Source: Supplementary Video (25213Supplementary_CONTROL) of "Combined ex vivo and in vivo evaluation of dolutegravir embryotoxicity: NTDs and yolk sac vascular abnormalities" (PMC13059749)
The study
The authors test whether the HIV drug dolutegravir affects mouse development. ICR mouse embryos are taken at E8.5 (4-5 somite pairs) and grown in rotating bottles of rat serum medium at 37°C for up to 48 h, with or without drug; other embryos are exposed through injected mothers.

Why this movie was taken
It is the live version of the control panel of the culture figure, with no dolutegravir. The paper labels it E8.5 + 48 h of culture, embryos inside the intact yolk sac, although it cites it in a passage about 24 h. The figure legend calls this panel control medium; the methods list 0.04% DMSO for controls, so vehicle is uncertain. It is a screen recording of stereomicroscope camera software: controls left and centre, live image right. There is no stain or fluorescent marker. The software gives the full image as 20.86 × 15.65 mm; no scale bar. The recorder's counter runs from 00:52 to 01:00, about 8 s.

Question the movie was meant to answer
What do drug-free cultured embryos and their yolk sacs look like live, and what movement, if any, is visible in them?

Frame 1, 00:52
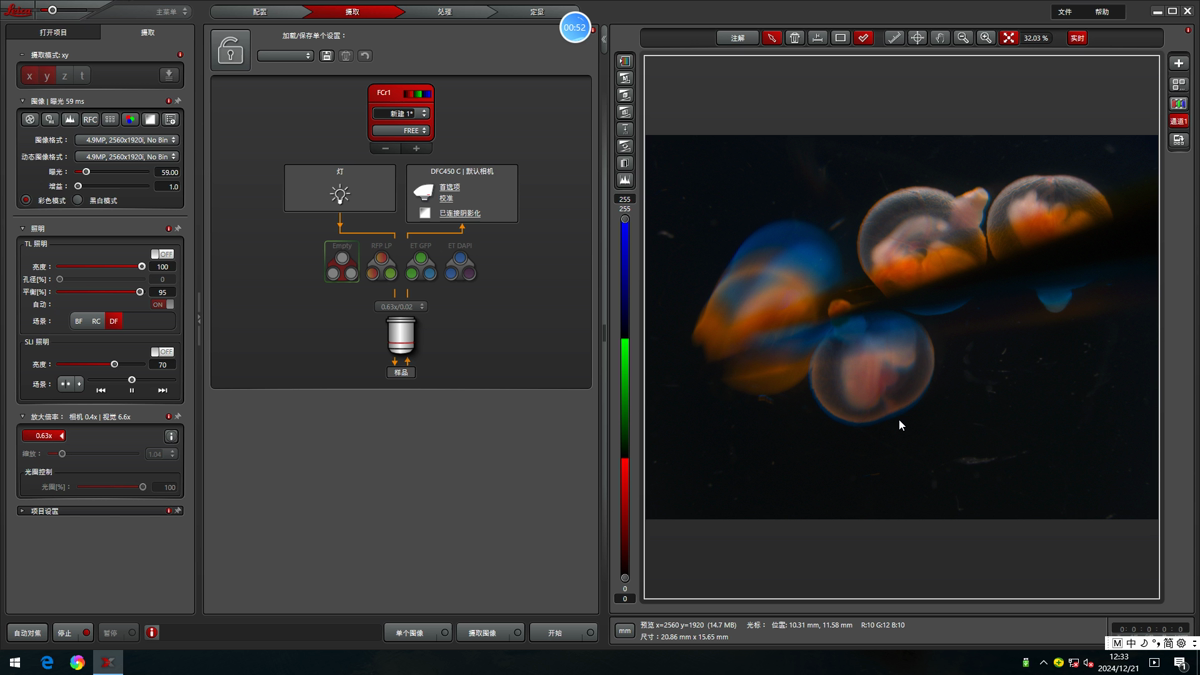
Each of the three visible conceptuses is a mouse embryo enclosed in its visceral yolk sac, which at this age is both its feeding organ and its first blood-forming organ. The sac's outer endoderm takes up and digests serum proteins, while its inner mesoderm makes blood islands and vessels carrying primitive red cells. Once the heart tube beats and the vitelline vessels connect, blood circulates between sac and embryo. The rotating bottle supplies gas and nutrients that would otherwise come from the mother. These drug-free embryos set the baseline for dolutegravir: sac expansion, vascularisation, embryo growth and, live, heartbeat and flow.

The sacs are intact, round and distended, roughly 5 mm across by the software's scale, as expected after about two days of growth. Their walls are translucent enough to show a pale, curved embryo in each of the two less obscured sacs. The conical knob on one upper sac is probably the ectoplacental cone. Fine lines in the upper walls may be vessels or folds. The lower embryo has a pinkish-red region, probably blood in the heart or trunk, whereas the strong tint under the upper pair may be glare from the out-of-focus object crossing them. A single frame cannot show whether the hearts beat.

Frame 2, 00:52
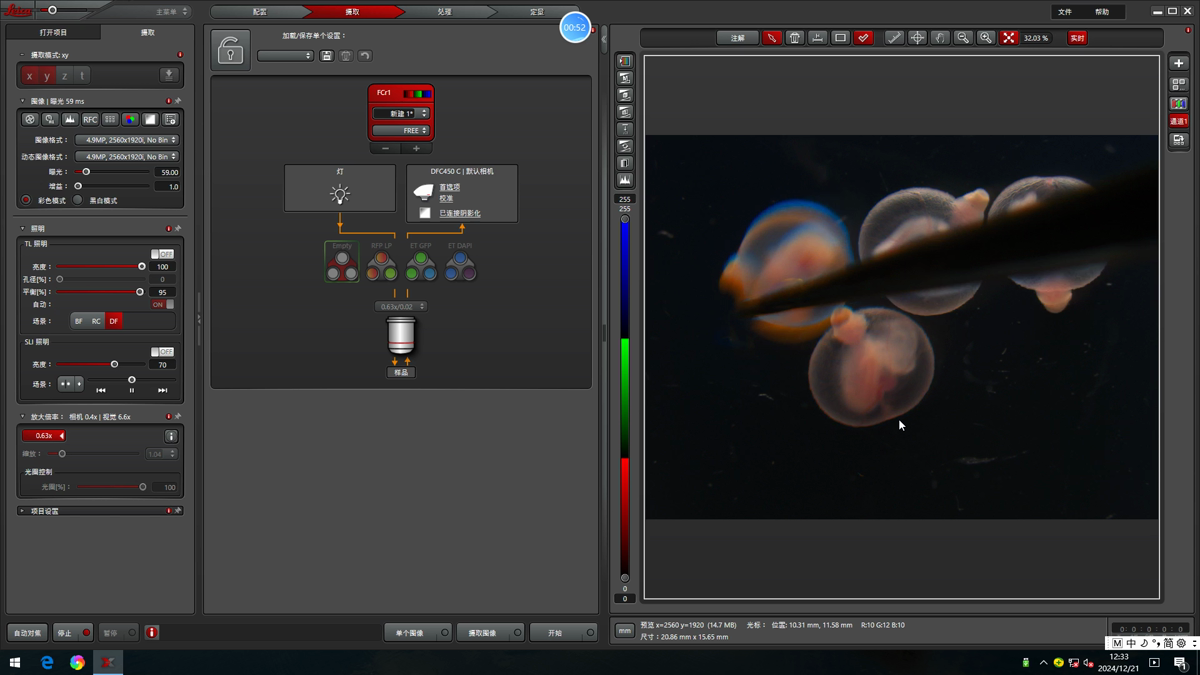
The embryos make no movement of their own that can be identified here; the change comes from a handling tool sweeping across them, displacing the leftmost conceptus and uncovering more anatomy. That leftmost body is a fourth conceptus, so the earlier count of three was too low. The strong tint under the upper pair has gone, which supports reading it as an artefact of the moving tool rather than blood.

The lower embryo is now clear: a pale, rounded head curls toward a long trunk, and a compact deep-red region lies between them. That is where the heart sits in a turned embryo, so it is probably the heart filled with primitive red cells, though pooled blood alone does not prove beating. Each sac appears to carry a single blunt knob, probably the ectoplacental cone, the trophoblast that would help build the placenta. The sacs remain round and distended despite the disturbance, so their walls are holding in the fluid that cushions the embryo.

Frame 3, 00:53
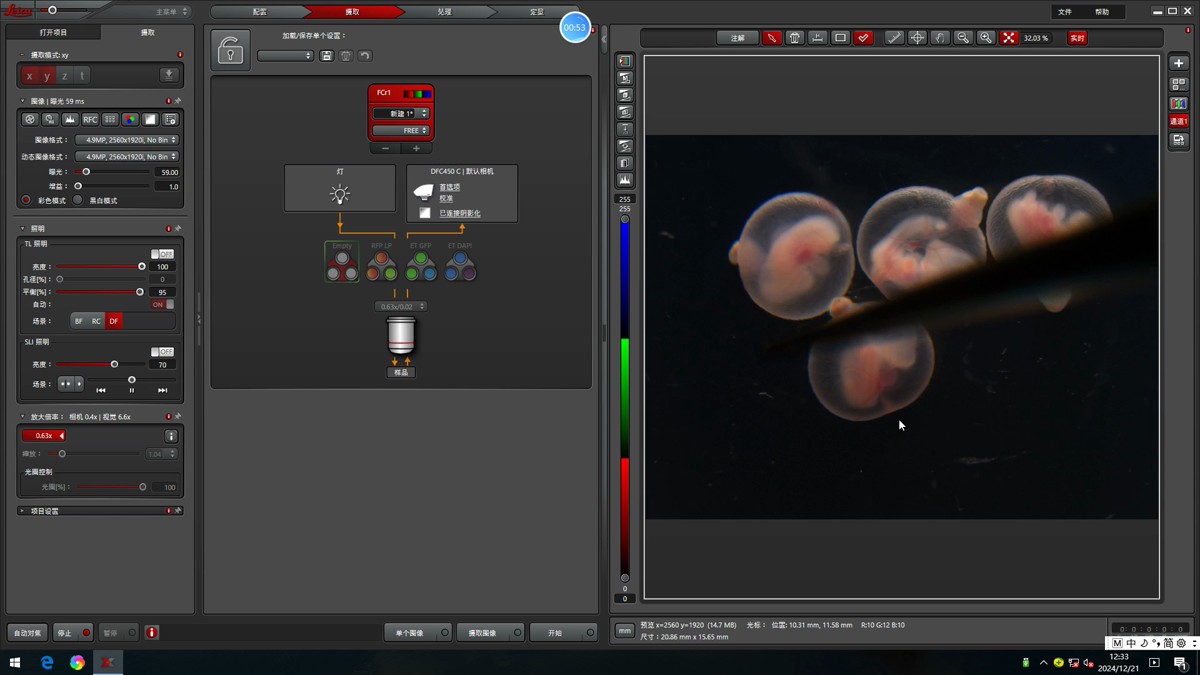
All four control embryos now show blood-coloured tissue inside their sacs, so primitive red cells have probably accumulated in each, not just the lower one. As the tool moves down and the leftmost conceptus comes back into focus, that embryo shows a compact red centre within its curved body. The upper-right embryo has a similar red area in its trunk, probably heart or another blood-rich region such as the liver primordium. In the upper-middle conceptus, fine reddish branching lines near the curled embryo are probably vessels, either the embryo's own or vitelline vessels linking it to the sac. The sac walls themselves remain pale, with little obvious large-vessel pattern at this magnification.

The leftmost sac is round and unruptured, so its earlier blurred, fringed look was defocus or motion. The lower embryo's red region keeps much the same size and place. Two views about a tenth of a second apart cover only a fraction of one beat, since mouse hearts of about this age in culture beat roughly 1.5-2 times per second [PMC7403774], so this comparison cannot show whether it is beating.

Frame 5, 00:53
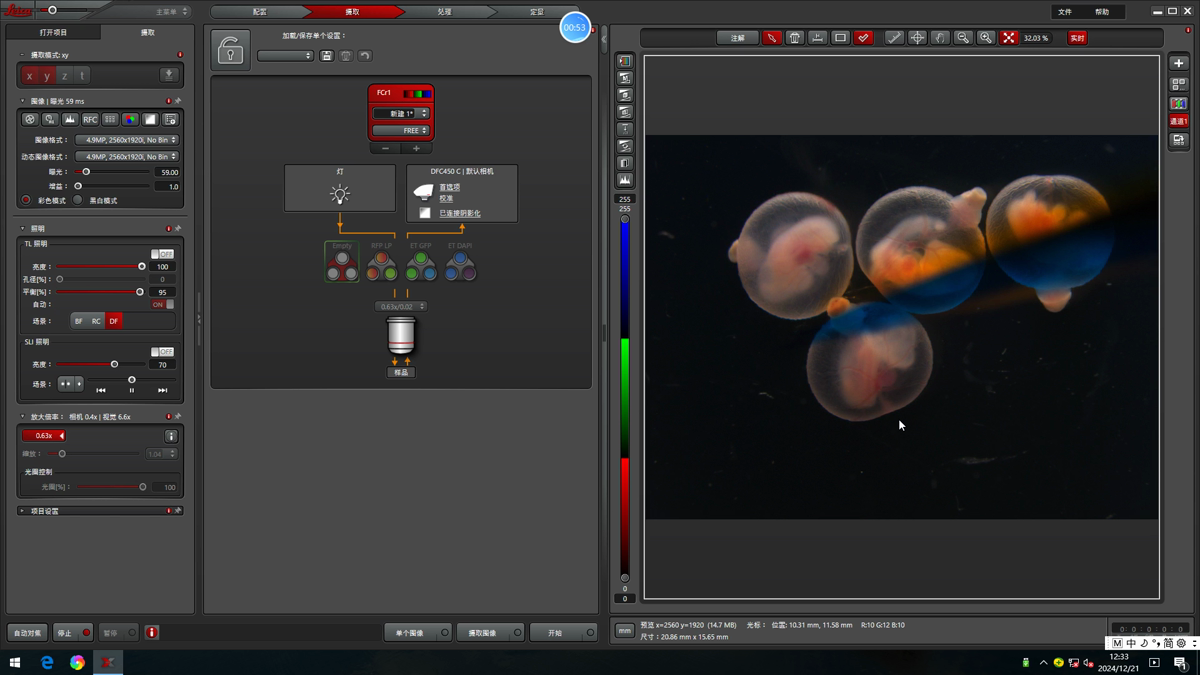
The embryos and their sacs hold their form over this interval, and no heartbeat, blood flow or body movement can be separated from the passing tool. The strong tint across the upper pair and the top of the lower sac follows the tool's band and colours the fluid-filled space as well as tissue, so it is a motion artefact, not a sudden flush of blood. It also covers the upper-middle and upper-right embryos' blood-rich regions, so any change in those hearts is hidden here.

The lower embryo's presumed heart region, outside the band, keeps its depth and place, which gives no sign of contraction. Fine reddish lines crossing its trunk are probably vessels of the yolk sac wall lying over the embryo, or vitelline vessels. They suggest the sac's blood islands have joined into a vascular network, with more vessel pattern than I credited earlier. The upper-right sac, now nearly uncovered, is round and closed, with its probable ectoplacental cone attached.

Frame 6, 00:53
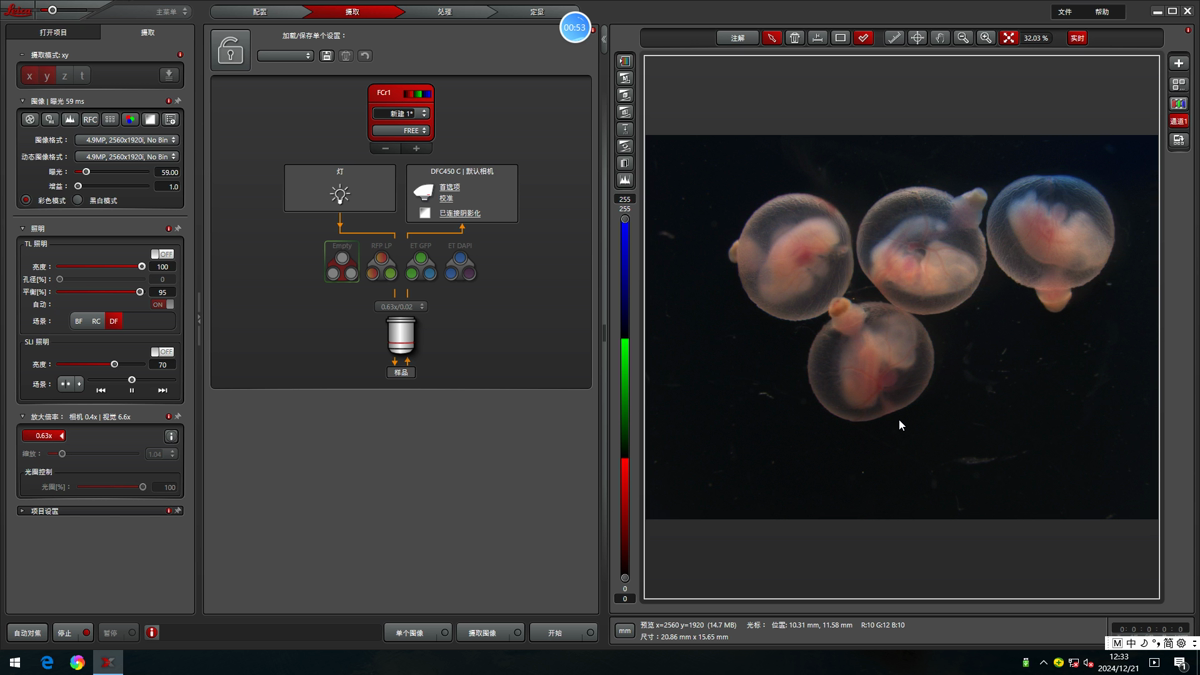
The control embryos have probably completed axial turning in culture. At 4-5 somite pairs, a mouse embryo is still bent backward with its dorsal side concave; between about 9 and 13 somites it rotates into the fetal curl [PMC10435082]. With the tool gone, the upper-middle embryo shows that curl most clearly, its body wrapped around a small central gap. The turning itself happened before this recording.

Small red regions lie on the inner side of that curl, and fine reddish branches cross its pale tissue, supporting a blood-filled heart region and vessels in the embryo or overlying sac. The upper-right embryo keeps a diffuse red area after most of the tint clears, so blood there no longer depends on the artefact. The pinkish base of its probable ectoplacental cone may also contain blood, though its source is unclear.

The lower embryo's red bulge stays distinct and full, with nothing to suggest a contraction. No beat or flow is resolved.

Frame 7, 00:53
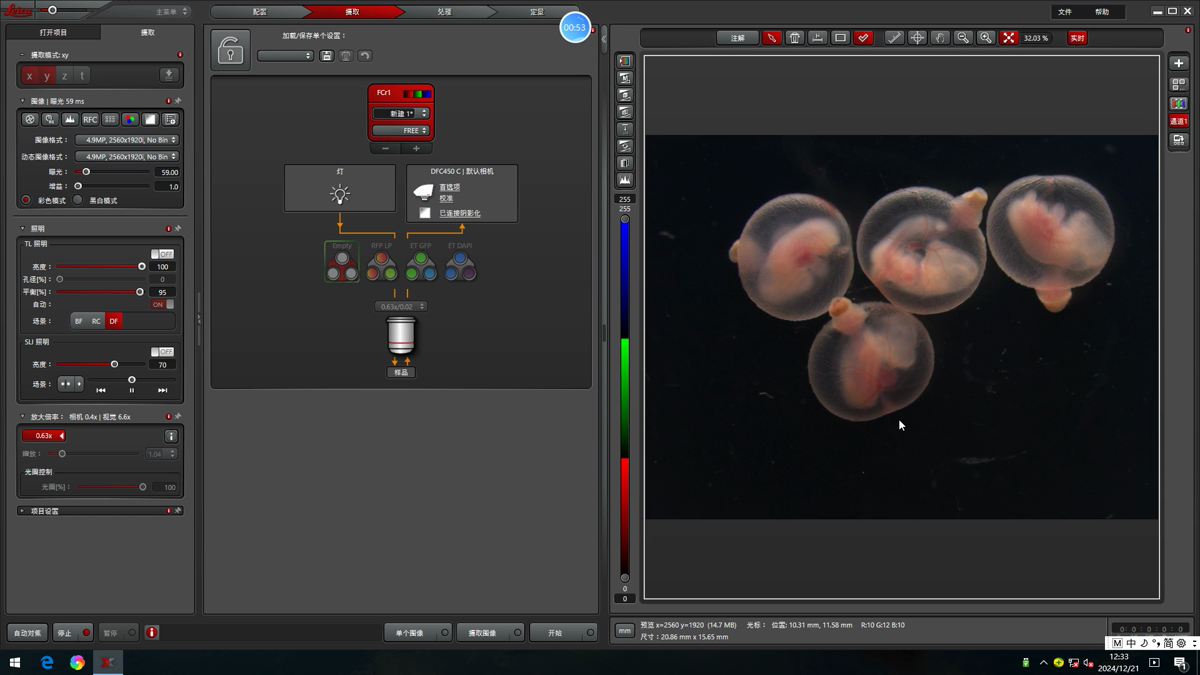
The upper-middle embryo gives a first hint of a heartbeat. A blood-filled spot next to the centre of its curl is distinct in the previous view and has faded about a tenth of a second later, while a second spot beside it, farther from the centre, stays red. A chamber expelling primitive red cells would do this, but a single change just as the tint clears is only a candidate. The curled trunk and the fine branches across it keep their places, as vessels would, though this does not prove perfusion. The lower embryo's red bulge does not change, and no body moves.

The last tint has left the upper-right sac, and its embryo's surface rises into several rounded lobes. These may be pharyngeal arches, limb buds, parts of the head or a bulging heart chamber, but its orientation is too uncertain to choose. A reddish spot sits where the upper-right sac wall puckers opposite its probable ectoplacental cone, and the leftmost sac wall has a similar patch. Both may be local blood pools in the yolk sac's vascular layer.

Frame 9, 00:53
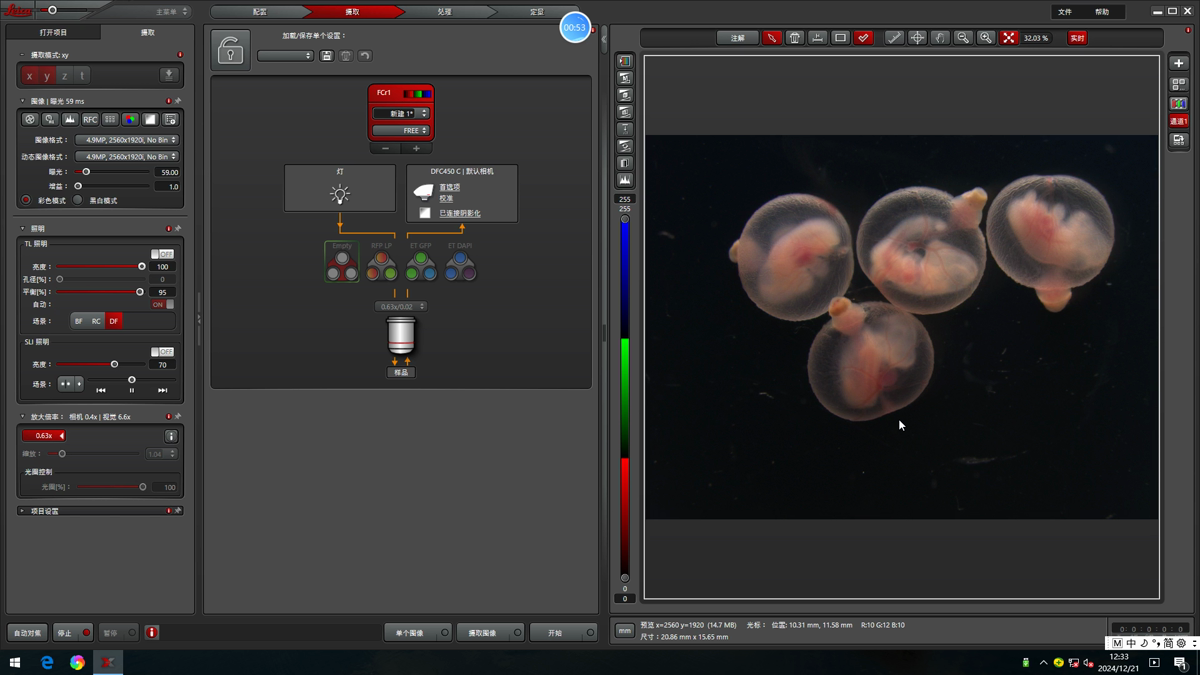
The embryos lie still, and the heart remains the only organ likely to be moving at this stage. In mice, somites are only beginning to form muscle around E9.5-10.5, and spontaneous trunk movements start about two days later, so motionless bodies are expected and say nothing against viability.

No heart visibly changes in this brief interval. In the upper-middle embryo the spot next to the centre of the curl stays pale while its outer neighbour stays red, as if the first chamber were empty and the second holding blood between contractions. The lower embryo's red bulge keeps the same depth and outline. About a fifth of a second is less than half the 0.5-0.7 s cycle usual for cultured hearts of about this age [PMC7403774], so stillness here does not mean that a heart has stopped. No blood can be followed along the fine vessels.

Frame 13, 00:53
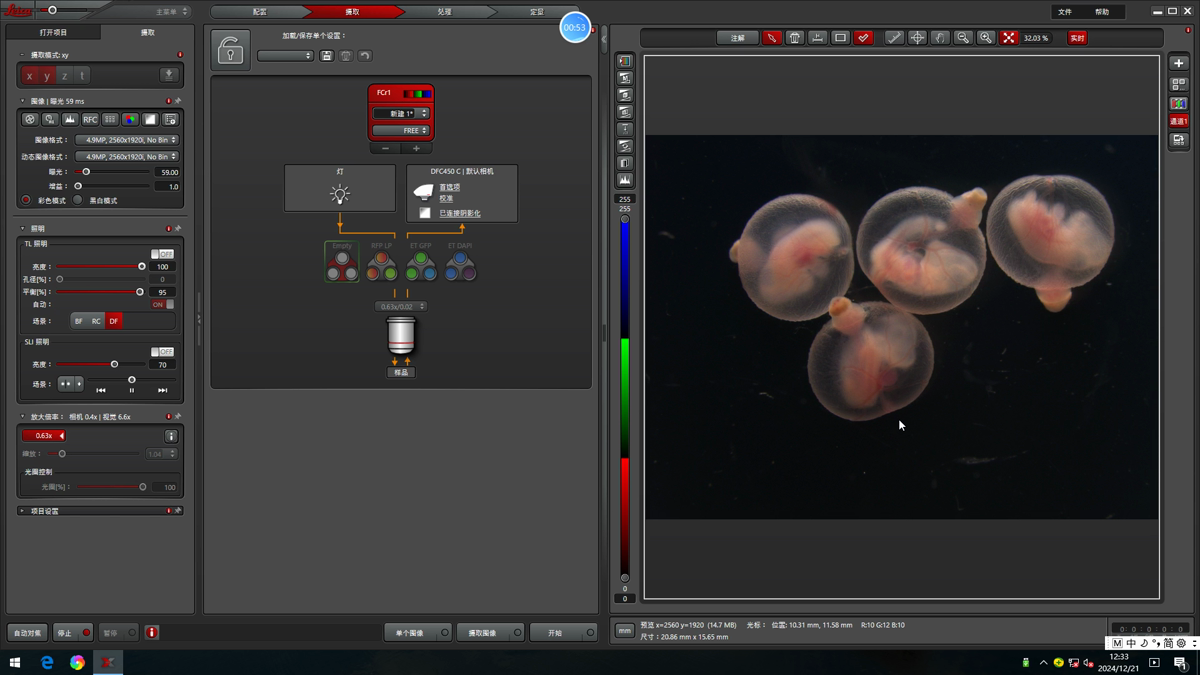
Two control hearts now beat visibly. In the upper-middle embryo, the outer of the two blood-rich spots fades as the inner one, next to the centre of the curl, swells into a rounded, blood-filled body and then begins to pale. In the upper-right embryo, one of the rounded lobes widens and darkens while the red area beside it lightens, then the lobe pales again. That lobe is therefore a heart chamber, not an arch or limb bud. In each heart, primitive red cells are probably passing between neighbouring chambers within a few tenths of a second, while trunk, vessels and sac wall hold still.

In a mouse heart of this age, excitation releases calcium in the cardiomyocytes, and the atrium contracts before the ventricle. The bulging chamber that fills is probably the ventricle and the region that lightens the atrium, though outlines alone do not settle it. The lower embryo's red bulge does not change, the leftmost embryo shows no clear beat, and no flow along vessels is resolved.

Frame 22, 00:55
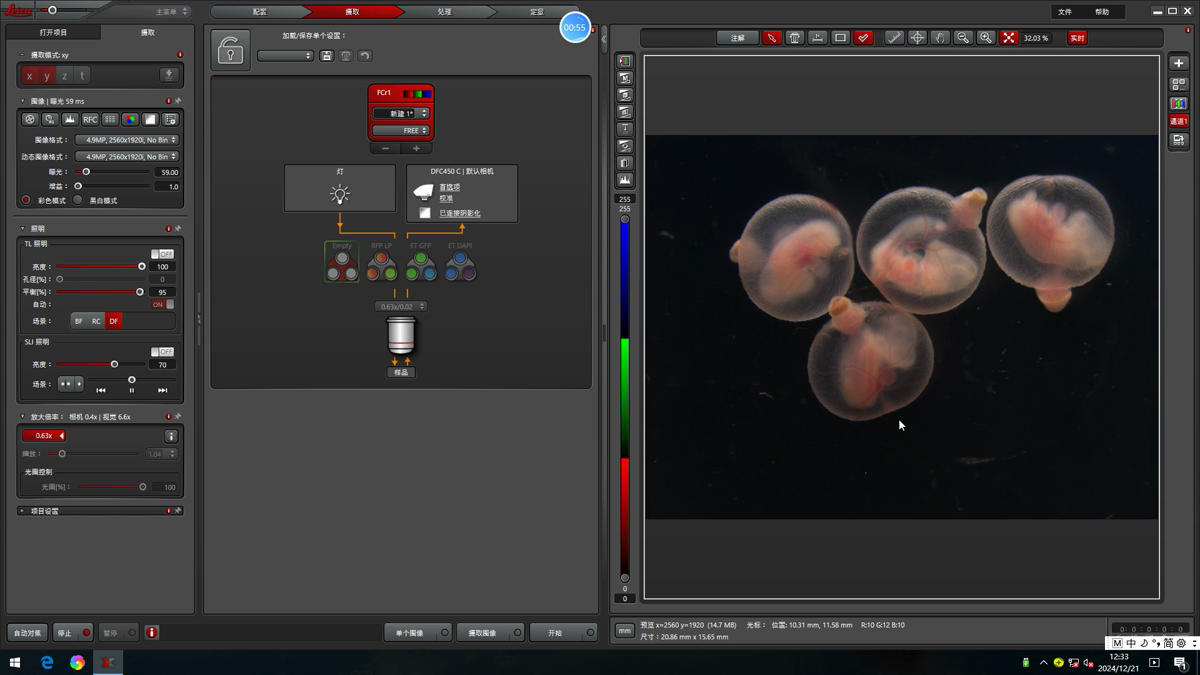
The lower embryo's heart contracts once, and it refills slowly. At 00:54 its deep-red bulge blanches and draws in by about 0.1 mm on its free side within roughly 0.3 s, while the adjoining head and trunk barely shift. It then regains colour and size gradually over the rest of the interval, without a second contraction. A chamber that expels its primitive red cells and slowly refills would do this, and lighting would not, because its neighbours keep their brightness. No comparable beat appeared earlier, so this heart is beating rarely or irregularly.

The other clear hearts keep a faster rhythm. The upper-middle embryo's inner spot fills twice, each time as the outer spot pales, and the upper-right embryo's rounded lobe fills twice, each time as the red area beside it lightens. That repetition fits two chambers contracting in turn, with trunks and vessels steady. The leftmost embryo shows only faint variation around its heart region, and flow through vessels remains unresolved.

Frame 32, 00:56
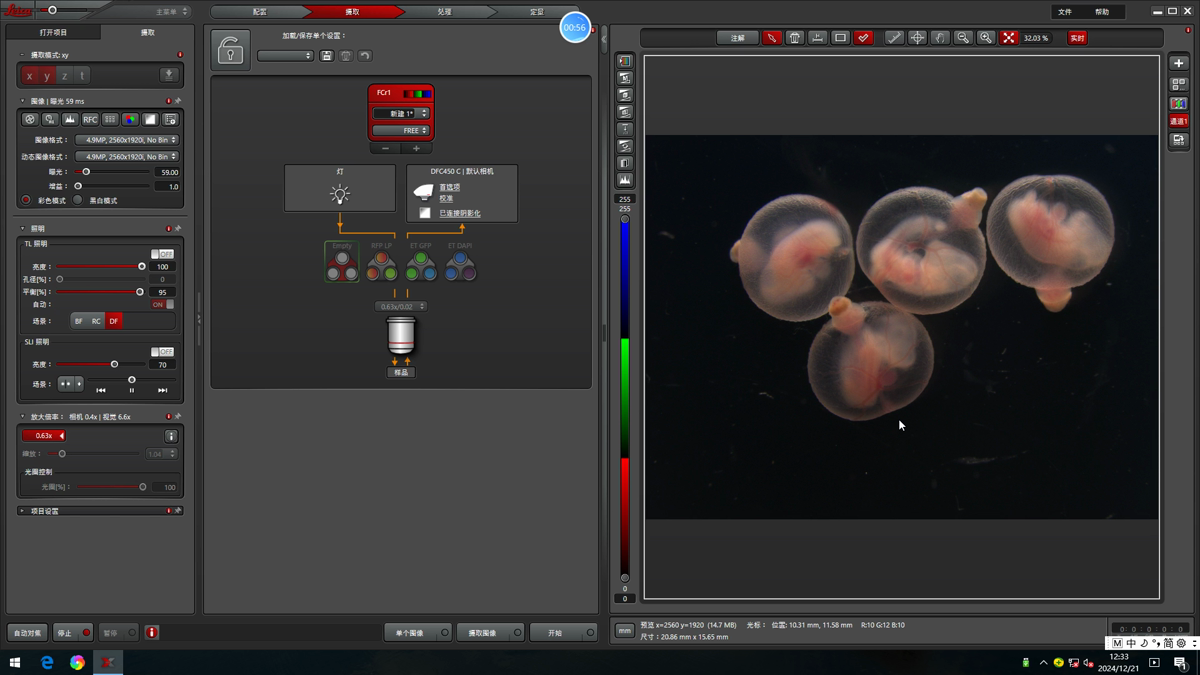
The upper-middle and upper-right hearts keep beating, while the lower heart does not contract again. In the upper-middle embryo the inner spot fills about every 0.6-0.7 s, always as its outer partner pales. The upper-right embryo's lobe fills a little more often, and it now does so a few tenths of a second before its neighbour's. Trunks and vessels stay fixed. The lower embryo's bulge only finishes refilling, from partly pale to dusky red, so one contraction has been followed by a long pause.

In the leftmost embryo, a pale rounded lobe beside the red core starts to deepen slowly late in the interval. This could be a heart chamber filling for longer than usual, though the change is small.

Such beating would need no help from the mother or from nerves. In other work, embryonic pacemaker activity arises in the venous pole, in cells expressing Hcn4 and Shox2 [PMC4679406], before functional innervation. No blood can be followed through vessels.

